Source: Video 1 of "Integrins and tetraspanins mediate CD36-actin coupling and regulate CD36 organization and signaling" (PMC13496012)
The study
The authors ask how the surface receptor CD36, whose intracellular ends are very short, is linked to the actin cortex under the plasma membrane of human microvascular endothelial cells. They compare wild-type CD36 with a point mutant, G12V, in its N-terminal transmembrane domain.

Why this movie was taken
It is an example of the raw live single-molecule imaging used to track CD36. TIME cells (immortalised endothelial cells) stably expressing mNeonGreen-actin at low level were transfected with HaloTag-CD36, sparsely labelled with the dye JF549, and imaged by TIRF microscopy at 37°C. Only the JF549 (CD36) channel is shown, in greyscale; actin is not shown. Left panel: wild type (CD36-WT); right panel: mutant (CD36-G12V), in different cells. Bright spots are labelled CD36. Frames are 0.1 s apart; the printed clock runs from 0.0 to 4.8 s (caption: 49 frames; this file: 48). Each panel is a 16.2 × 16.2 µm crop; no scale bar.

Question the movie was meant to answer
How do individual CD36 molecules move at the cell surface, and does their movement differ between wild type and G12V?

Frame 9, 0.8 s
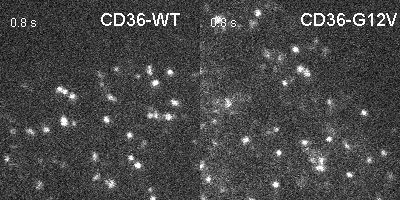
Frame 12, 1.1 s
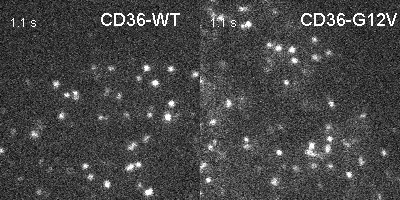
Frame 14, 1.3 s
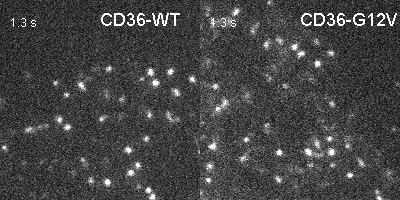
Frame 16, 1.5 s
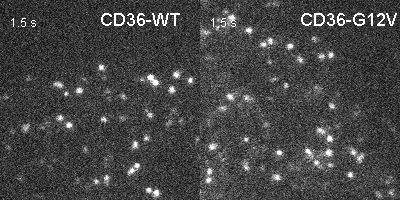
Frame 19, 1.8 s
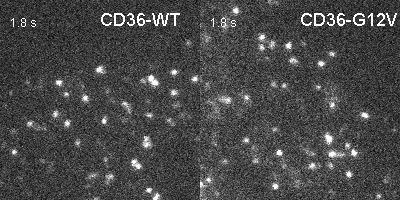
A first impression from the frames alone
A persistently dim wild-type spot creeps one way for about 4 s. Seen: a faint, compact spot can be followed through nearly all close-ups from about 0.8 s to the end. Read by eye, it moves roughly 0.8 µm overall, mostly in one direction and in steps well under 0.1 µm, while held sites nearby do not drift. The notes describe only held and fast receptors, so this looks like a third behaviour. Inference: a slow single label at the surface should be sharp and bright, so persistent dimness suggests it sits deeper in the evanescent field, as in a vesicle or invagination, or is a trap carried by slow cortical flow.

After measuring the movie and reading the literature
A dim CD36 spot wanders, not creeps
One faint CD36 spot near the edge of a living endothelial cell can be followed for almost five seconds, but instead of creeping steadily one way it wanders slowly, with a probable pause in the middle, and its motion cannot be told from ordinary slow diffusion with a brief trap.

The movie follows single dye-labelled CD36 receptors near the lower surface of endothelial cells. The first reader picked out one persistently faint wild-type spot near the cell edge and proposed that it creeps one way, as a vesicle or a trap carried by flowing actin. Neither proposal can be tested directly here: there is no surface-only dye, no vesicle marker and no second recording with this spot.

The spot itself is real. It is fitted in 48 of 48 frames with an error near 12 nm, and a kymograph shows one continuous faint line. It ends 0.82 um from its frame 9 position, as the reader estimated, and gives about a third to two thirds of the light of four bright held sites.

Steady creep is not seen. The spot first moves backwards, then forwards for 0.6 s, stays within a small area for 2.5 s, moves again for 0.4 s and steps back. Only 56% of steps go forward, as chance predicts. Whole-track displacement and anisotropy do not exceed simulated diffusion at about 0.014-0.02 um2/s. Some results go the other way: the exponent over all 48 frames is nominally high, and segments picked after looking are elongated. The test would catch a steady drift of this size only about half the time.

The pause is suggestive, not established. It is tighter than simple diffusion over the whole track, but only marginally so on the part free of overlap, and 6 of 23 other tracks pass the same test.

Dimness does not mark a class. Four of eight other faint sites persist through nearly the whole movie, fainter still, and stay put. The spot's image is not widened, and its brightness does not follow its steps, though its second run is marginally dimmer. Bulk actin flow is absent, while an imposed shift is recovered; single speckles do move in mixed directions.

The best reading is slow diffusion with a probable brief confinement, a kind of motion already described for other membrane cargo and already sorted by the source paper into free, confined, immobile and directed classes. A vesicle, or a receptor on the upper membrane, is not excluded. A bright receptor covers the spot in about frames 16-24, so identity there is inferred. In the authors' overlay the spot appears split between two tracks, one coming from that receptor: a tracking caution, not biology. Figure images could not be opened. The finding is ordinary.

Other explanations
1. CD36 in a vesicle or invagination moving in bursts (about 18%). For: two runs at 0.64 and 0.92 um/s and the nominal segment results above; TRPM8 vesicles move and linger with D about 0.01 um2/s; second run slightly dimmer than the pause (amplitude 104 against 120, P 0.056). Against: reversals; no wider image; flux in all run frames equals the pause (P 0.85) and does not follow step size (rho -0.06, P 0.74). Needs a surface-only dye or vesicle marker: cannot be run. 
2. CD36 on the upper membrane of the thin edge, dimmed by the 80 nm penetration depth (about 8%). Inference; cannot be run with one TIRF angle. 
3. Several receptors relayed (about 7%). Possible handovers at frames 16-24 and 40-44; matching flux and position argue against. 
4. Trap carried by slow cortical actin flow (<2%). Bulk actin pattern at the spot shifts 0 px per 5 s and at most 1 px over 25 s; an injected 10-px shift is recovered. Needed: about 10 px in 3.9 s. The exact actin interval matching Video 1 is unknown, and individual speckle tracks in Video 4 do move a few pixels in mixed directions, so only bulk flow is excluded. 
5. Stage drift: rejected; long-lived held sites net 0.02-0.22 um, the largest one disturbed by a passing spot.

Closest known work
PMC13496012 (source, opened): same data; mobility classes including confined and directed; does not discuss this spot. Nearest other papers opened: PMC2518865, HPV-16 on HeLa cells, same moment scaling spectrum; its class 'fast random motion with transient confinement' (D >0.002 um2/s) matches best; different cargo. PMC2952625, TRPM8 vesicles by TIRF that move and linger 2-8 s, D about 0.01 um2/s; similar motion, different cargo. PMC5500227, potassium channels transiently confined by cortical actin; different protein, actin imaged. PMC3164835 (earlier CD36 tracking, recalled): not in the open collection, untested. Searches 16-18, 22-24, 27-29 found no report of a dim creeping CD36 spot. Left as new: nothing beyond one example track and a possible linking error in the overlay.

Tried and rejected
Greedy tracking jumped to the bright neighbour in frames 18-24; replaced by multi-Gaussian fitting, where width was capped at 1.9 px and amplitude is inflated in frames 18, 23 and 24; interpolating those frames leaves the a check results unchanged. Width was refitted free. My first reading called the pause robust; the overlap-free test and the 23 other tracks weaken it. My first reading said there was no brightness trend; the second run is marginally dimmer. First actin-flow estimate could be dominated by the static edge; repeated with high-pass filtering and an injected shift. No repeated frames. Bright spots are clipped at 255, so their excess brightness is a lower limit.

